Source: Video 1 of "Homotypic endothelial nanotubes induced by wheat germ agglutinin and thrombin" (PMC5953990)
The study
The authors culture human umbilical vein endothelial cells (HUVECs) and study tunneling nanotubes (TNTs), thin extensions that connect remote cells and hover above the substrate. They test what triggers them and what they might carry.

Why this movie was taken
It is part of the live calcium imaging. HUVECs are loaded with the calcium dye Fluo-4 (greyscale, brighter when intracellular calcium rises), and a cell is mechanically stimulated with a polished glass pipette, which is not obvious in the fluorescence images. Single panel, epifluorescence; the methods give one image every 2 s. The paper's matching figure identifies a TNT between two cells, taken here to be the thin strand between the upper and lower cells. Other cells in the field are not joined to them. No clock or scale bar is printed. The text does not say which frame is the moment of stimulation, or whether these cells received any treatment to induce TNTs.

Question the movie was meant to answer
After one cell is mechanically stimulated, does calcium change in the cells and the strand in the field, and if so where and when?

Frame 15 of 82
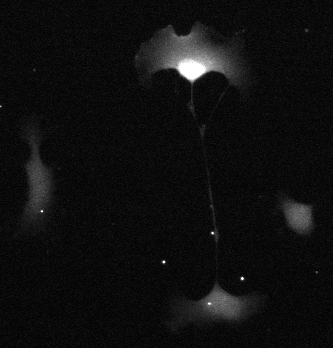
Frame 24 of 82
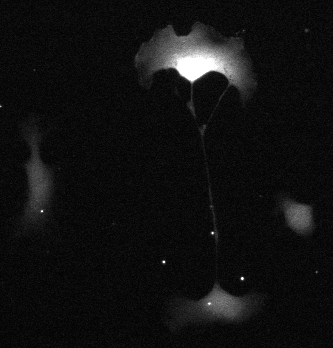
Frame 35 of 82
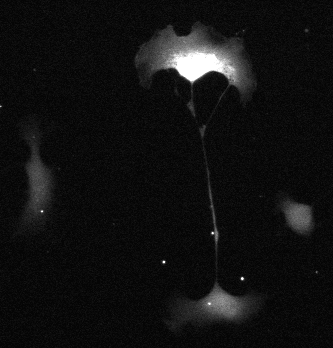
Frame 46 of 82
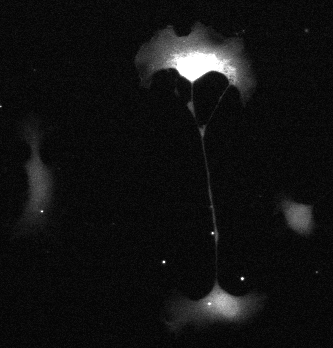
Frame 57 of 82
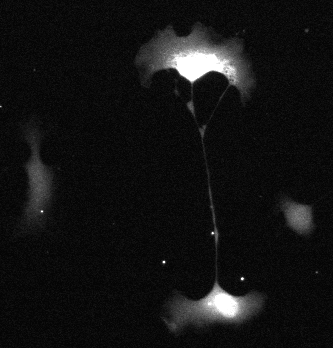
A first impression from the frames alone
Calcium front runs through the strand toward the stimulated cell and dims behind itself. Seen: the strand brightens first around its lower swelling (frames 28 to 33). The segment below the fork and then the fork swelling brighten later (frames 38 to 46), while the lower half is already dimming. Known: passive diffusion from a high upper cell should fill the nearest segment first and would not dim behind its front. Inference: the strand may support its own regenerative release or entry, started at a sensitive site far from the source by a faster or subthreshold signal such as IP3, or by a trigger from the partner's side. The strand would then act as an excitable element rather than a pipe.

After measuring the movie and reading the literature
Calcium in nanotube starts far from stimulated cell
In one strand between two endothelial cells, calcium rose first in the part near the cell that was not poked, around a swelling, and only later toward the poked cell; what triggered this was not tested, and two other movies show the ordinary order.

This is one strand and one event, 1 of 3 movies, and no test of mechanism is available in the files.

A HUVEC is poked and a neighbour, joined to it by a long thin strand, later responds. The paper presents this as calcium travelling from the stimulated cell along the nanotube to its partner. Inside this strand the pixels show a different order.

The upper cell rises from frame 11 and its short legs brighten by frames 14-16. The main strand stays near rest for about 16 frames, apart from a graded rise at and just below the fork. At frame 28 the lower swelling jumps abruptly. Half-rise then comes progressively later toward the stimulated cell, from frame 29.7 at the swelling to 37.9 at the fork, about 52 um away. Much of the lower half is back to about half its rise when the fork is still near its frame-45 peak. The partner soma rises steeply only at frames 45-57, with a second, smaller strand peak. Strand width and position are stable, strand pixels are not clipped, and mock strands are flat. The first reader's observation is confirmed.

It has limits. At the 20% threshold the swelling still leads, but rows 164-196 rise together and the fork precedes the stretch just below it. The swelling cannot be separated in time from the strand just beneath it. The lower soma drifts up 16% before the strand fires, against 2-3% in unconnected cells, so a partner-side trigger stays alive.

The interpretation is partly supported. Calcium filling from the upper cell cannot start at the far end, so a local source in the lower strand is well supported for this event. A faster messenger such as IP3 is the simplest trigger, but it is inferred. The strand below the fork may also belong to the lower cell. A regenerative front is not established: a passive model driven by the swelling trace gives roughly the right middle timing with D of 70-100 um2/s. It misses peak heights and the fork's peak, on faint signal.

In Videos 2 and 3 the strands brighten outward from the stimulated cell, and the varicosity in the Video 2 strand does not lead. That counts against a general pacemaker role for swellings.

Fig. 7 shows this movie with the strand bright at 60 s, but neither figure nor text gives this order. The nearest paper I opened, on ARPE-19 cells, reports the forward order. Active calcium signals in nanotubes and IP3 passage through their gap junctions are in print by title and citation; neither original could be opened. I rate this a new case of a known kind.

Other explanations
(a) Trigger from the partner's side (about 25%). For: the lower soma drifts up 16% before the strand fires, against 2-3% in unconnected cells; rows 244-274 fire with the swelling within error. Against: the soma's steep rise comes 15-25 frames later, and rows 274-282 half-rise only at frame 44.
(b) Extracellular ATP acting on the strand or lower cell (about 10%). For: mechanical stimulation can release ATP (established knowledge). Against: the left and right cells rise only 2-3% by frame 26. Not excluded; no blocker was used.
(c) Passive filling by calcium from the upper cell as the whole account (under 3%). It explains only the early graded rise at the fork.
(d) Focus, thickness, glare or display artefact (about 2%): stable strand width and position, flat mock strands, no clipping in the strand.
(e) Spontaneous strand transient that happens to follow the stimulus (a few per cent, overlapping with a). Ten frames of baseline are too few to exclude it, and with one event chance cannot be measured.

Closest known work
Nearest paper opened: PMC3310865, mechanically stimulated ARPE-19 cells. Same: one poked cell, a TNT, calcium in the strand and then the partner after 13.5 s, unconnected cells silent; it cites active propagation by IP3 receptors within TNTs as one possible mechanism. Differs: order is stimulated cell, TNT, partner. Left as new: in one HUVEC strand the lower part rises before the part next to the stimulated cell.
Smith, Shuai and Parker 2011, "Active generation and propagation of Ca2+ signals within tunneling membrane nanotubes": closest by title; not opened (an id guessed from memory failed; not found by search). It may already contain remote starts and backward runs; I could not check.
Lock, Parker and Smith 2016, PMC5035603: not open. Its title, and review PMC5651011 (opened), say IP3 passes through TNTs by gap junctions.
PMC3469499 (passages read): astrocyte-to-neuron calcium and depolarisation through TNTs; no start site within the TNT in the passages read.
PMC5953990 (source, opened): forward propagation claimed.
PMC8851476, PMC8347715, PMC7956326, PMC9806176, PMC5788888 (passages only): no reversed front in what I read.

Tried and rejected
Onset simultaneous or starting at the fork: rejected on half-rise times; on 20%-rise times the swelling is still first but rows 164-196 are not separable and the fork precedes rows 140-148. Movement, width change, defocus: rejected. Clipping in the strand: rejected. Passive spread upward from the swelling: not rejected on timing. Start at the swelling rather than just below it: not resolved. Repeat in Videos 2 and 3: not found; the Video 2 varicosity does not lead. Part of the Video 3 profile is unusable because of uneven background.

